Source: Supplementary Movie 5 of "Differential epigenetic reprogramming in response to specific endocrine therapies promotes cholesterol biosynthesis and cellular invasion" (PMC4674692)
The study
The authors compare oestrogen receptor-positive human breast cancer cells (MCF7) with derivatives chronically exposed to different endocrine therapies, using gene expression, chromatin profiling and cell behaviour assays. LTED cells are MCF7 derivatives kept long term without oestrogen, as a model of aromatase inhibitor resistance.

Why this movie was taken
It is the mock-treated condition of a 3D assay testing two inhibitors of cholesterol biosynthesis, Lovastatin (HMGCR) and Terbinafine (SQLE); companion movies show ethanol, Lovastatin and Terbinafine. LTED cells were left in hanging drops for 5 days to form an organoid, which was then embedded in a Matrigel drop and monitored in real time. Single greyscale panel, apparently transmitted light with no fluorescent marker; the dark mass is the organoid. 93 frames; no clock or scale bar in the frames shown, and the frame interval is not given. The paper's quantification compares organoid area at day 2 with day 0; whether the movie spans exactly this period is not stated.

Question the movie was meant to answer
Without inhibitor, do the outline and area of an LTED organoid in Matrigel change over time, and do cells move into the surrounding matrix?

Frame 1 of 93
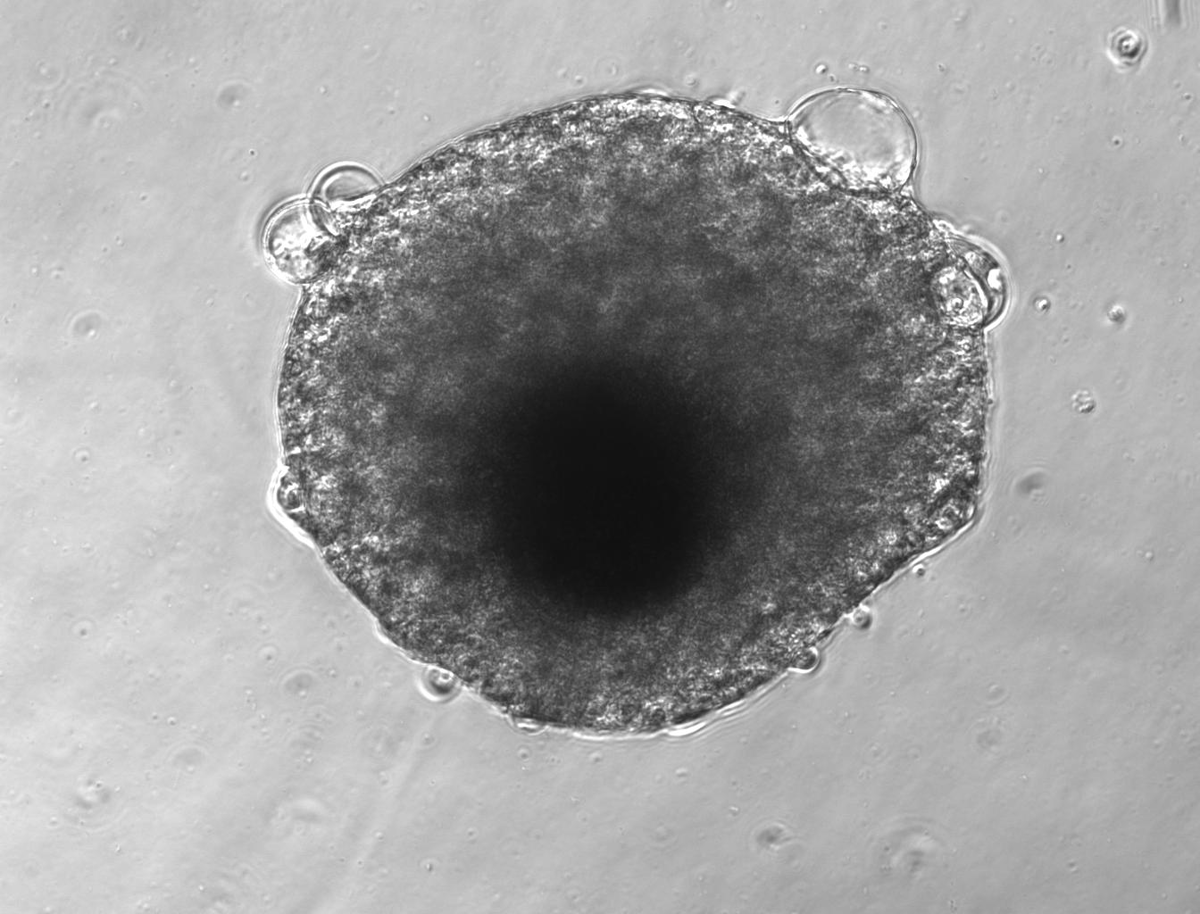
The LTED cells have built one cohesive organoid, and at the start it sits in the Matrigel as a closed mass with no strands or files of cells leading into the matrix. MCF7-derived cells are epithelial and are known to hold together through E-cadherin junctions, which during five days in a hanging drop would pull loose cells into a compact body; the continuous, mostly smooth margin fits that. Matrigel, rich in laminin and collagen IV, now gives the outer cells a substrate they can grip through integrins, so the test is whether they stay bound to neighbours or advance outward. This mock-treated organoid keeps its HMGCR and SQLE activity, setting the baseline for the inhibitors.

The rim transmits light and looks granular with cells, whereas an off-centre core is nearly black. Its even, round, texture-free form could be a shadow in the light path as readily as thicker, denser, hypoxic or dying tissue, so it says nothing secure about the cells inside. At a few places on the upper flanks, the surface bulges into clear, thin-walled blisters, probably fluid-filled cysts formed by epithelial ion and water transport, though swelling of damaged cells is possible. Small rounded bodies on the lower margin and in the gel may be loosely attached or shed cells, or debris, and they show no invasive shape.

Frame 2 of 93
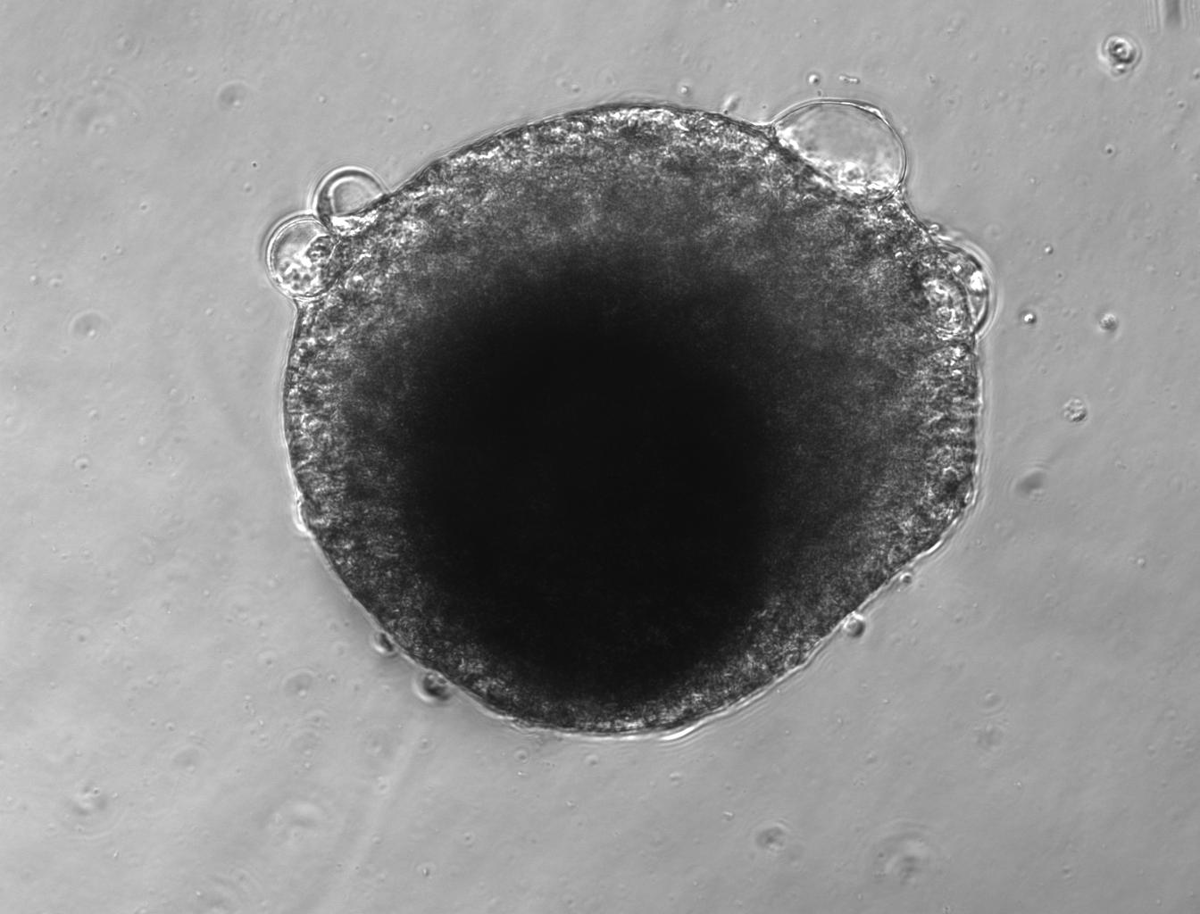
The organoid is compacting rather than spreading. Its outline draws inward by a few per cent in area, most clearly along the top and both sides. Cells are probably pulling together through actomyosin tension carried across E-cadherin junctions, or the tissue is relaxing toward a rounder form under its own surface tension.

The black core more than doubles in area, but the tissue has not changed nearly enough to explain that: a few per cent of contraction adds little thickness, and the cell-free gel dims by about a tenth at the same time. The darkness is therefore better read as a shadow spreading in the light path than as thickening, hypoxia or death.

Small bodies in the gel on the upper right shift toward the organoid, those nearest it moving furthest, beyond a small downward drift shared with the lower-left gel. This is expected if surface cells grip the Matrigel and drag it inward, although settling of the fresh gel could contribute. The largest blister flattens slightly but stays closed, and the others persist, so their walls hold during the contraction. No cells or strands enter the matrix.

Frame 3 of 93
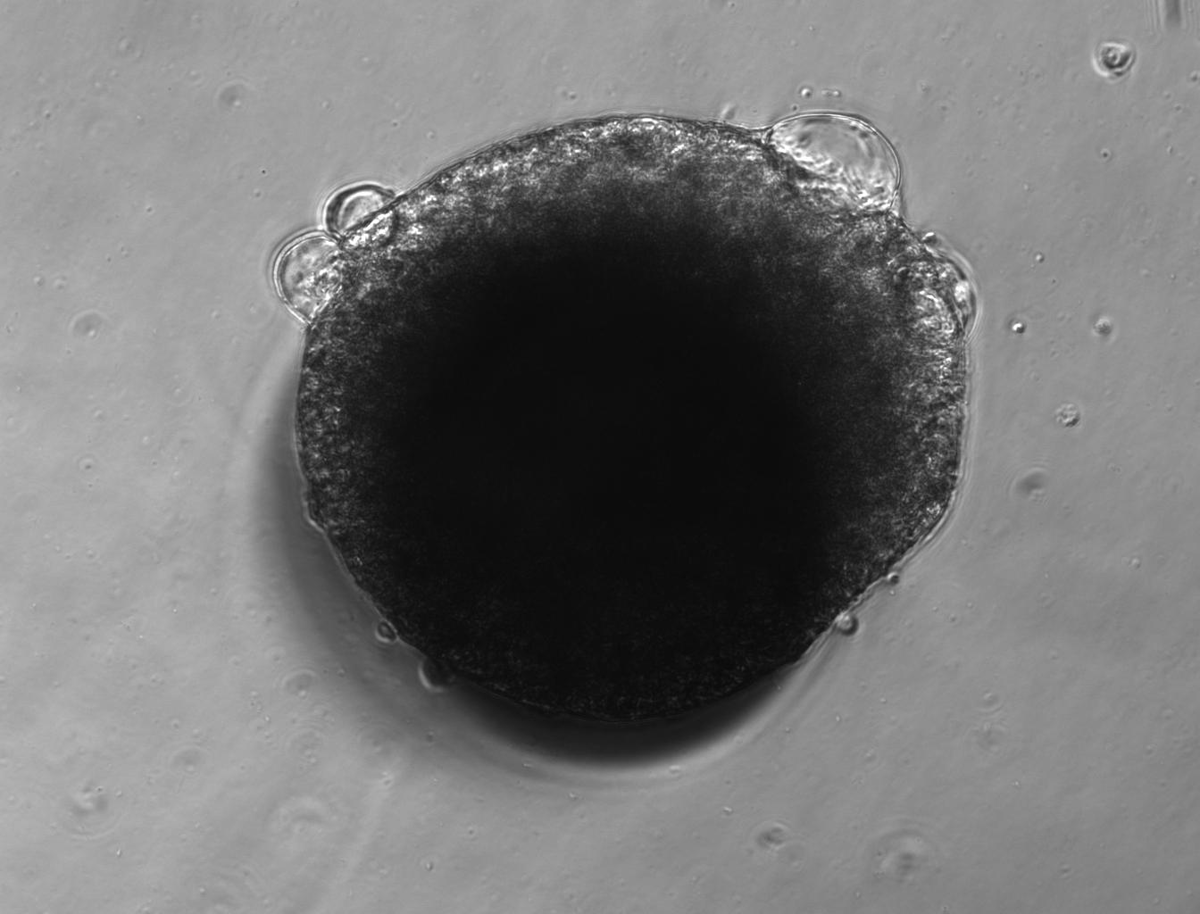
The organoid keeps compacting. Its sharply focused outline draws in by another few per cent, most securely across its width and at the top, as expected if cell adhesion and actomyosin tension go on pulling the body together.

The darkness now spreads almost to the lower edge and beyond it, forming a smooth, blurred crescent over the gel along the lower and left margin. It has no cell texture, the small attached bodies still mark the focused edge inside it, and the open gel dims by another tenth. It is therefore a shadow cast across tissue and gel alike, not outgrowth or overhanging cells, and it makes the lower margin harder to measure.

Small bodies in the gel above and to the right again move inward, the nearest furthest, while distant ones to the left and below hardly move. This graded pull strengthens the case that the gel is coupled to the contracting surface, though whether through integrins remains a guess. The blisters ride inward with the surface and stay closed. No cells or strands enter the matrix.

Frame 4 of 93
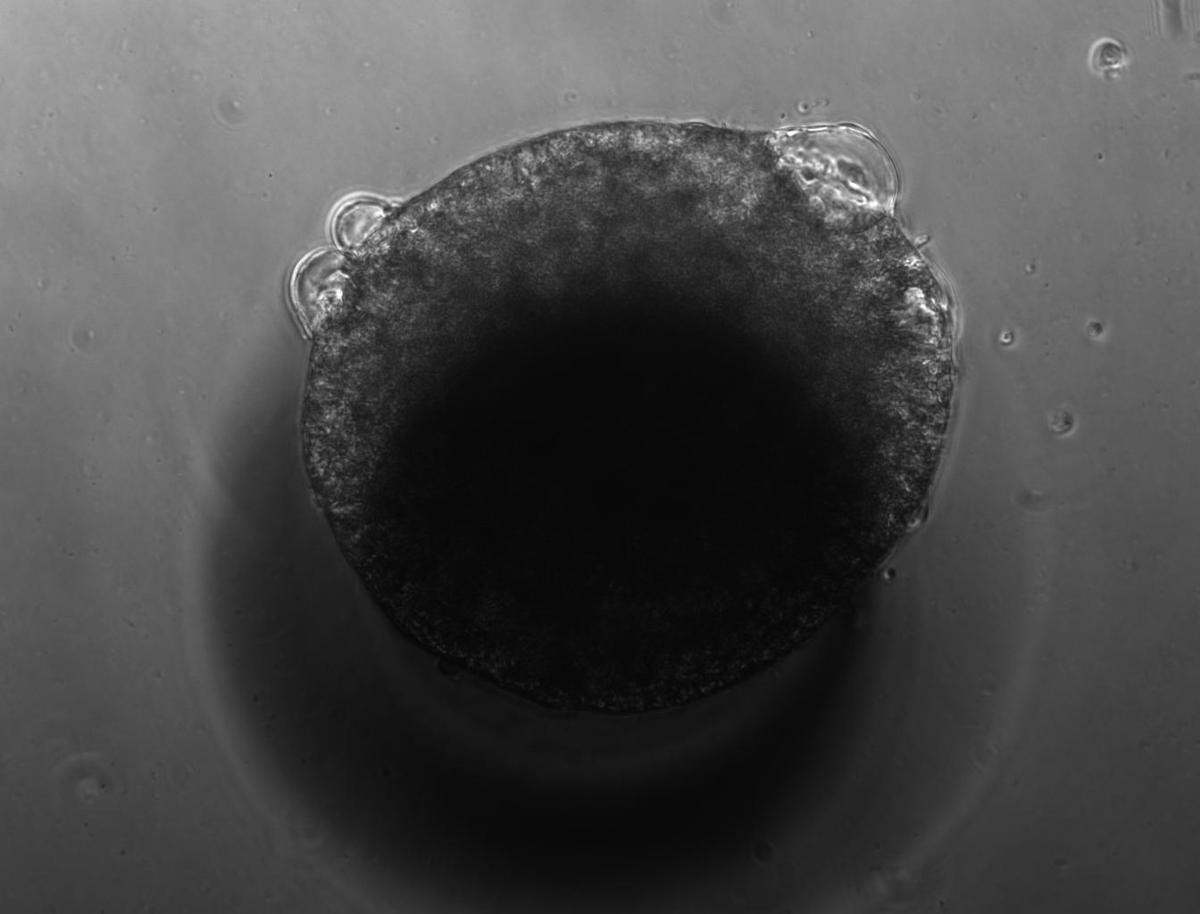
The organoid is still contracting as one body: its sharp, continuous margin draws in by a few per cent in width and slightly in height. Bodies in the gel to the right again move toward it, including a pair beside its right flank, so the surface and matrix probably remain mechanically coupled while actomyosin tension pulls the cells together.

The darkness moves independently of the tissue. It spreads far beyond the lower margin as a smooth, untextured disc, while the upper part of the organoid transmits light again and the surrounding gel dims. That is how a displaced shadow behaves, so core opacity cannot report thickness, hypoxia or death.

The largest blister flattens further and the right-flank one sits lower, perhaps from fluid loss or surface tightening, but their walls show no clear rupture. No invading strands are visible, though the shadow hides detail below.

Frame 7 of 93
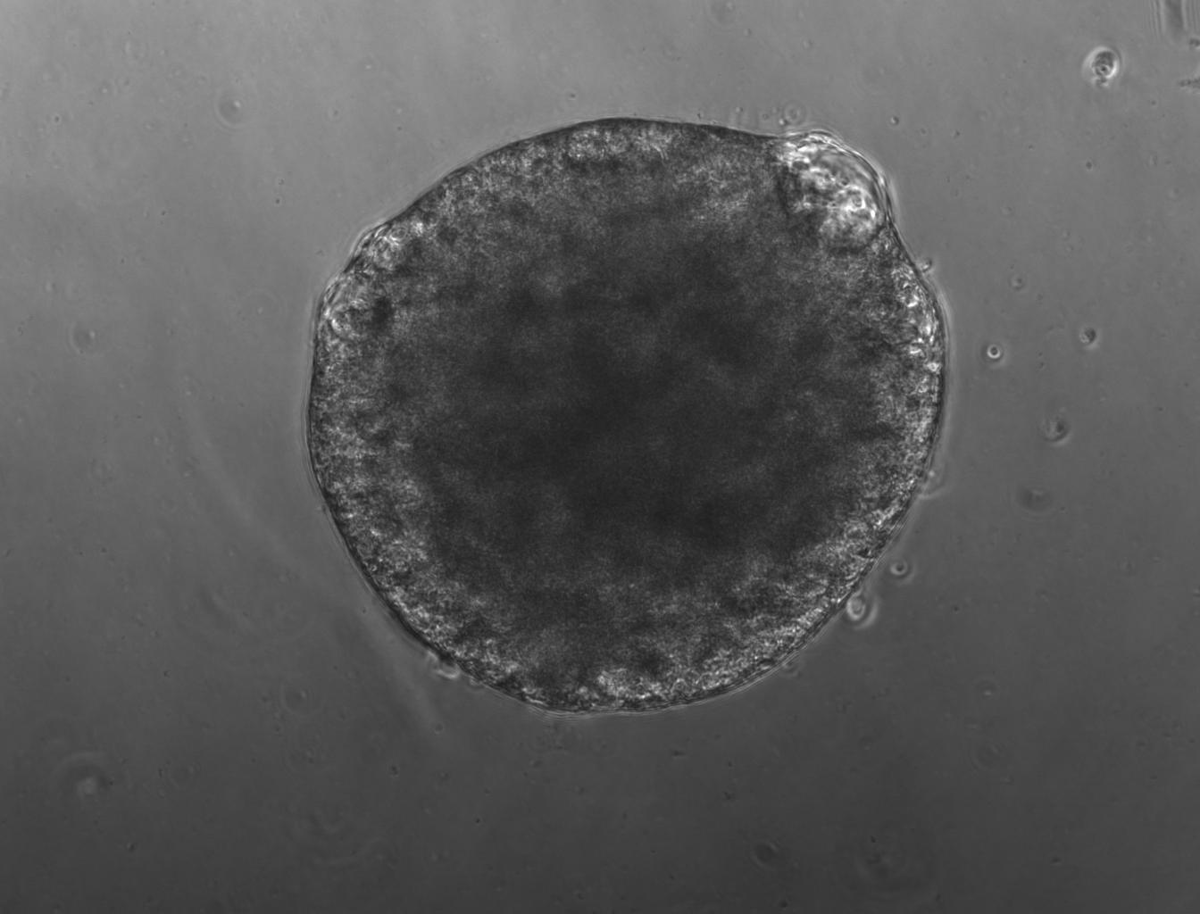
The organoid is smoothing its surface as its fluid-filled blisters empty. The two on the upper left subside over successive frames into shallow bumps, and the right-flank one flattens too. The largest loses most of its clear space, so its wall now lies close to the textured cells beneath. This stepwise loss without a visible tear suggests slow leakage or resorption, perhaps helped by surface tension or gel pressure, rather than sudden bursting.

Contraction of the main body has slowed: it narrows by only a few per cent, and its height barely changes. Bodies in the gel to the right still move toward it, the nearest furthest, so cells and matrix probably remain coupled.

The shadow disappears abruptly, and even the centre now transmits light, so the organoid has no opaque core. The exposed lower margin is closed and continuous, with no invading strands.

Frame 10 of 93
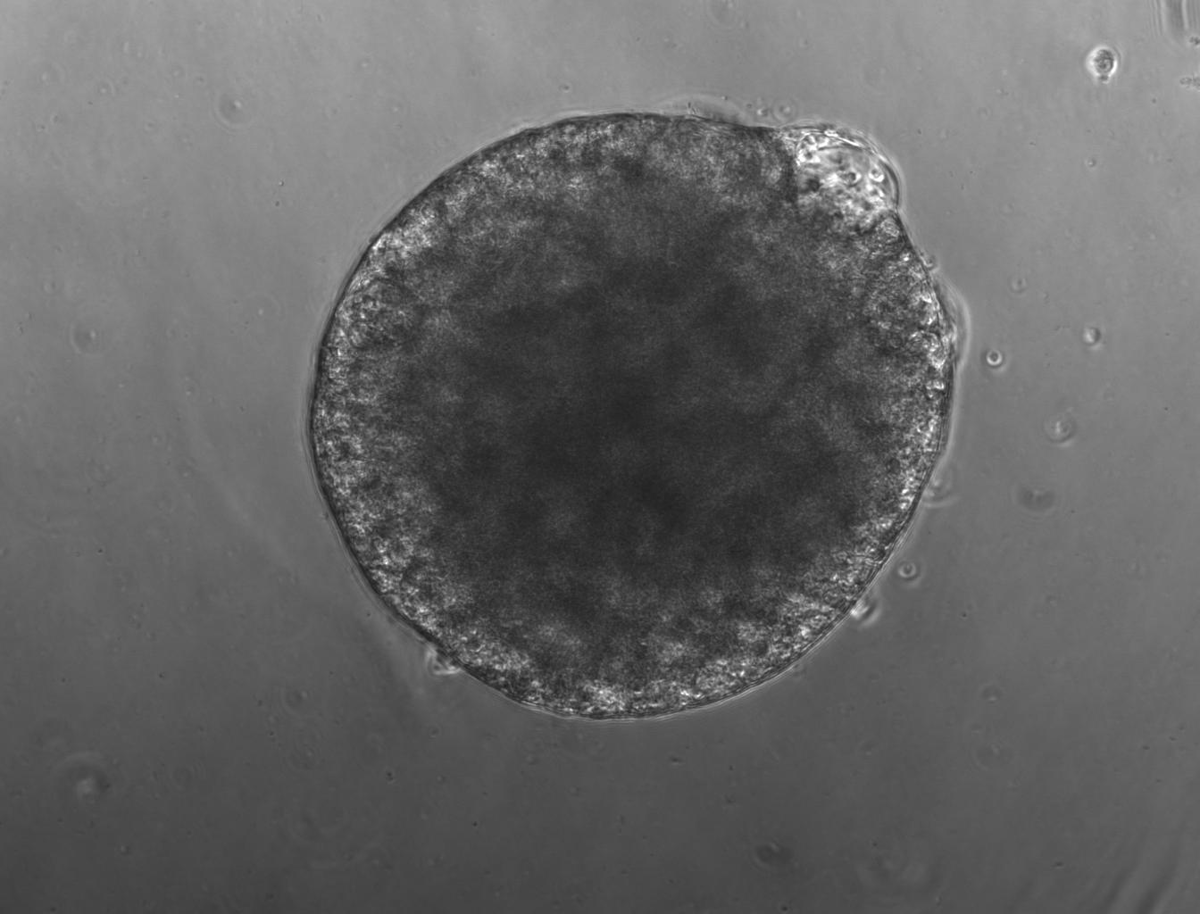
The organoid has stopped contracting and is beginning to re-expand. Its height increases by about two per cent in small successive steps, while its width gains about one per cent. Bodies in the gel some way off the right flank, previously drawn inward, now shift slightly outward, whereas the two nearest the surface slide a little downward along it without moving away, and left-hand ones do not move. The inward pull on the gel has therefore ended, but this pattern is too uneven to show that the surface pushes the matrix; elastic recoil of the gel would look similar. Relaxing actomyosin tension, fluid uptake or cell growth could each contribute to the re-expansion; growth alone cannot be inferred from such a small change.

The upper-left bumps merge into a smooth contour, but a new blister lifts from the right flank and persists, a shallow one appears at the top, and the largest becomes rounder and more sharply set off. The earlier reading of general emptying was too one-way: blisters probably fill and drain locally as fluid transport and leakage shift, although rearranging cells may also reshape them. These bulges have smooth, closed walls, and no cells or strands enter the matrix.

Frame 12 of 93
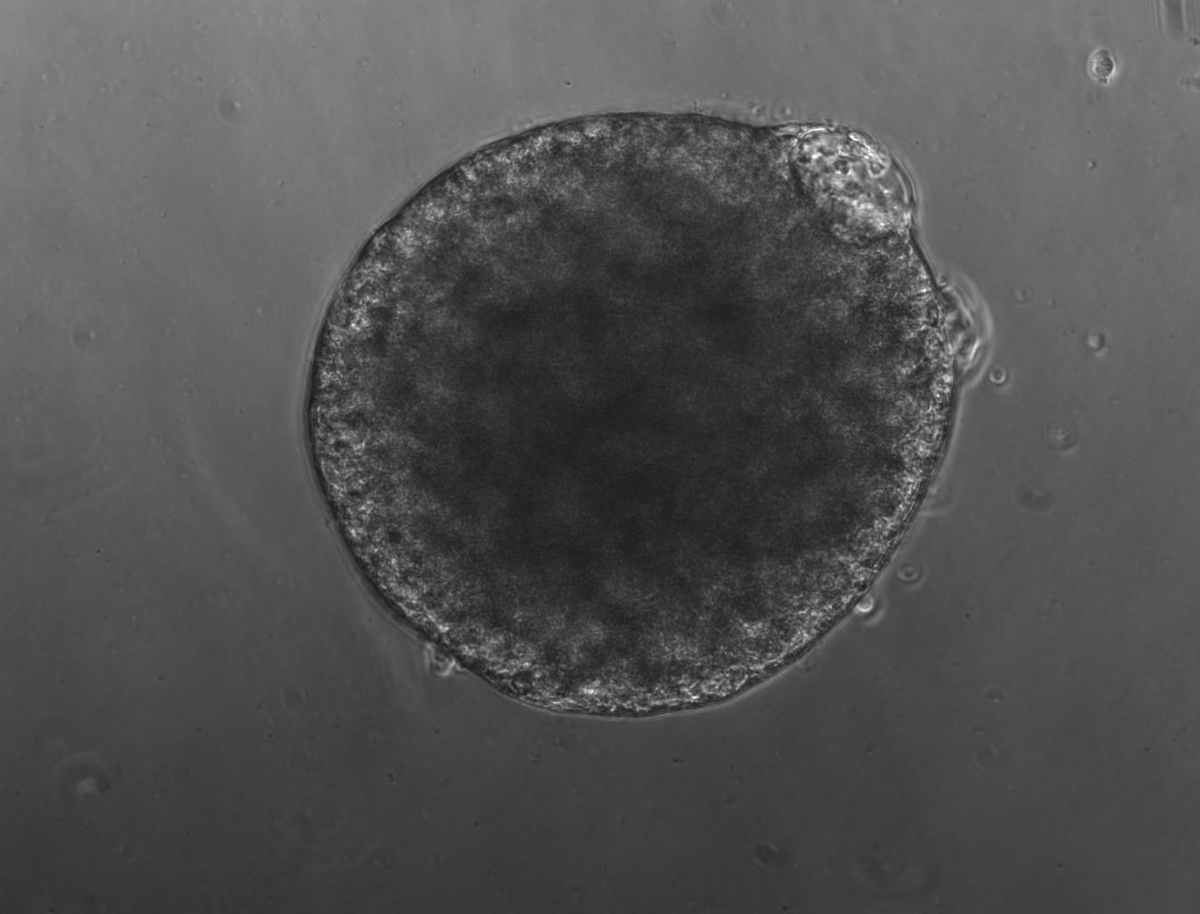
The organoid's overall size now holds steady while its activity concentrates in local blisters on the right side. Main-body width and height change by no more than about one per cent, so the re-expansion has nearly stalled. The right-flank blister stays shallow at first, then bulges abruptly into a dome with bright folds or cells inside. The largest blister also advances outward: a clear crescent opens beneath its wall, then granular material comes to occupy much of that space. Local fluid entry probably lifts the surface layer, with cells or loose material moving into the cavity, though a focus shift could alter how full it looks.

The shallow top blister has gone, and another at the upper left appears and vanishes, supporting local filling and draining. The nearest gel bodies slide downward along the flank and slightly outward, while distant ones barely move, so the swelling flank probably pushes the matrix aside. Both bulges keep smooth, rounded outer walls, and no strands or separate cells advance into the gel.

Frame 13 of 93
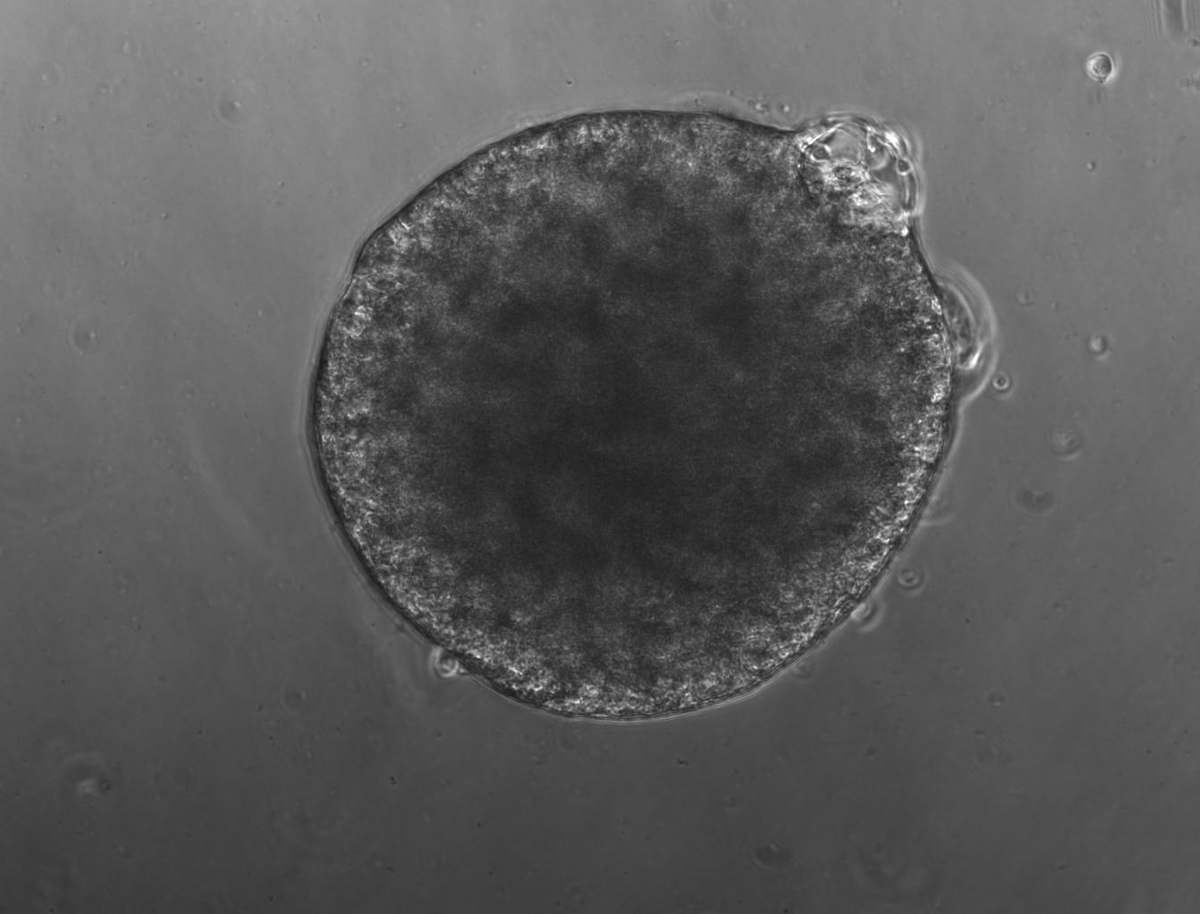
The largest blister refills with clear fluid, while the organoid's main body stays within about one per cent of its previous width and height. Its outer wall bulges farther from the surface, and several clear spaces separated by thin, bright partitions open where granular material had filled it; that material now lies mainly toward the base. Fluid has probably entered pockets between stretched cells or cell remnants, though swollen, blebbing cells could look similar. The rapid clearing weakens the earlier idea that cells migrated into the cavity: loose contents may simply be displaced by fluid. A slight focus shift, suggested by a sharper body in the gel, may exaggerate the change.

The right-flank blister also becomes a slightly larger, smoother dome, its bright fold now nearer its lower edge. Nearby gel bodies shift slightly outward and downward while distant ones stay put, consistent with local pushing on the Matrigel. Both blister walls remain closed, and no cells or strands enter the matrix.

